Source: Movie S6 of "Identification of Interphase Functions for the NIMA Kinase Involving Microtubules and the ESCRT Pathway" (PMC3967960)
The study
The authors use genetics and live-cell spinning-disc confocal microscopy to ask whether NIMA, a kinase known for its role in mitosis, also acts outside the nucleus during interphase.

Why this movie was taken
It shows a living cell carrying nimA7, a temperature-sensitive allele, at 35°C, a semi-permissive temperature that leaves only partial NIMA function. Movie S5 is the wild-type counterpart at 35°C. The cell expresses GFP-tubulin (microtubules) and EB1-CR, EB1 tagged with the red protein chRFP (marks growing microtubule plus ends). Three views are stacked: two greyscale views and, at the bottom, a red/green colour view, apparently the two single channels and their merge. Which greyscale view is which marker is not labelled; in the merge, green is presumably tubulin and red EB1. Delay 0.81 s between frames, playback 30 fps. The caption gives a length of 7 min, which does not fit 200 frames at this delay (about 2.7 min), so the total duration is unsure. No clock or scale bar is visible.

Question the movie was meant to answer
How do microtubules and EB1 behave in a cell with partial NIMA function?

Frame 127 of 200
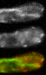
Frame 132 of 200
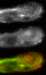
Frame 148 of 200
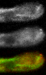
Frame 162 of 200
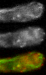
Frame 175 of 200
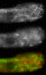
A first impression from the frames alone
Plus ends appear to pass the apex and follow the dome cortex to the far shoulder. Seen: EB1 foci advance up one flank. EB1 then sits at the apex and the far shoulder, and tubulin forms a curved line along the dome that becomes a nearly continuous cortical arc by 160-165. In wild-type Movie S5, EB1 foci end at the apex instead of passing it. Known: in fission yeast, interphase plus ends normally shrink at cell ends (PMC6216294). Inference: with partial NIMA, ends that reach the apex are not stopped or made to shrink, so they keep polymerising along the curved wall. A cytoplasmic, interphase role for NIMA at growing ends would explain this. The wider, blunter dome could produce the same behaviour by geometry alone.

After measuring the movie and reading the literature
Microtubule ends round a swollen fungal tip
In one swollen fungal tip with weakened NIMA kinase, growing microtubule ends reach the tip and others leave it along the far side, which the source paper already reports from this same movie as microtubules growing around the tip.

The key link was not seen: no EB1 focus in this movie could be followed without a break across the apex (0 tracks). The test for cause, a wide tip with normal NIMA, is not in the files. What follows concerns one nimA7 cell and one main event.

A hyphal tip normally receives plus ends that grow forward, touch the apex and shrink. The first reader thought some ends here pass the apex and run down the far side. I unrolled the cell rim into kymographs. EB1 climbs the lower flank at about 122-138. A tubulin bar lies across the apex at 140-146, and a nearly continuous arc follows at 158-162. EB1 then leaves the apex along the upper shoulder at 154-168, and another run follows at 178-186. EB1 at the apex is weak at 132-144, so continuity is inferred.

The flow is one-sided. On the lower shoulder only 20-24% of moving EB1 signal leaves the apex, on the upper 56-61%; in wild type it is at most 5% on either side. Near the apex 6 patches move away and 7 toward, against 0 and 15 in wild type. Several results are weaker. Within 132-165 alone the patch counts are one or two and change with threshold; tubulin direction does not separate the cells on the lower shoulder; and the automatic away tracks listed lie far from the apex, so some ends may start inside the tip.

Kymographs of two other movies show passage plainly: EB1 in S4 and NIMA-GFP comets in S2 cross the apex. Both cells have excess NIMA. If NIMA simply stopped ends at the apex, excess should not look the same. These tips are widened, and the authors found one-way EB1 in the 5 of 10 nimA7 cells with WT-like tips. Tip shape is thus at least as good a near cause, but this is correlation, and bent microtubules could instead cause swelling.

The finding is already in print. The paper says nimA7 microtubules grow toward and then around the tip, names this movie and Figure 9D as the clearest case, counts 48% of 56 EB1 instances moving away in abnormal tips, and draws the model in Figure 9E. Its Discussion proposes the same failure to shrink at the apex. A plant NIMA-related kinase is also known to promote shrinkage (PMC5552743). Nothing remains as new beyond the rim measurement and the caution on continuity.

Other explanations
(a) NIMA acts directly on plus ends or at the apex to stop growth. For: NIMA-GFP dome at tips (28% of 117 WT tips); ectopic NIMA-GFP on plus ends, EB1-dependent. Against: one-way EB1 in 5 of 10 nimA7 cells; the same rounding with excess NIMA; endogenous NIMA not detected on plus ends. About 0.3; untested here. (b) Geometry alone. For: width 10 px behind apex is 18.1 px in S6 against 9.2 in S5, S4 14.8 (scales not verified). Against: nothing here; a wide tip with normal NIMA is missing. A form of the best explanation. (c) Ends starting inside the swollen tip, e.g. from a nucleus close to the apex, and growing outward. For: away-moving EB1 is also found 19 px or more from the apex, and no track is continuous. Against: EB1 on the lower shoulder runs toward the apex before the event. About 0.15; not excluded. (d) Separate microtubules from each flank make the arc. For: tipward ends on the far flank meet others near +28 px at ~186. Against: far-shoulder EB1 leaves the apex side. About 0.1. (e) Focus change: may hide EB1 at the apex; does not explain directed runs (shuffled-frame null mostly 0, at most 1 track per run).

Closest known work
Nearest: PMC3967960 (source, opened): same movie, same behaviour, same proposed cause; nothing is left as new except the rim measurement and the note that continuity across the apex is unproven in this movie. PMC5552743 (opened, passages): loss of the NIMA-related kinase NEK6 in Arabidopsis lowers catastrophe of detached cortical microtubules from 0.022 to 0.010 per s; same family and direction, different cell and no tip apex. PMC6216294 (opened only as a word search, no hits; abstract read): kinesin control of catastrophe at fission yeast ends, no NIMA in the abstract. PMC3741187 (not opened): Neurospora EB1 moves mainly toward the apex.

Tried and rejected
Duplicate frames: none. One unbroken EB1 track across the apex in S6: not found. Uniqueness to 132-165: rejected. Tubulin direction as separate proof: rejected, not specific. Away tracks far from the apex as proof of passage: rejected. First S4 script failed on image format, rerun. Absolute speeds not interpreted: frame delay and stated length disagree.

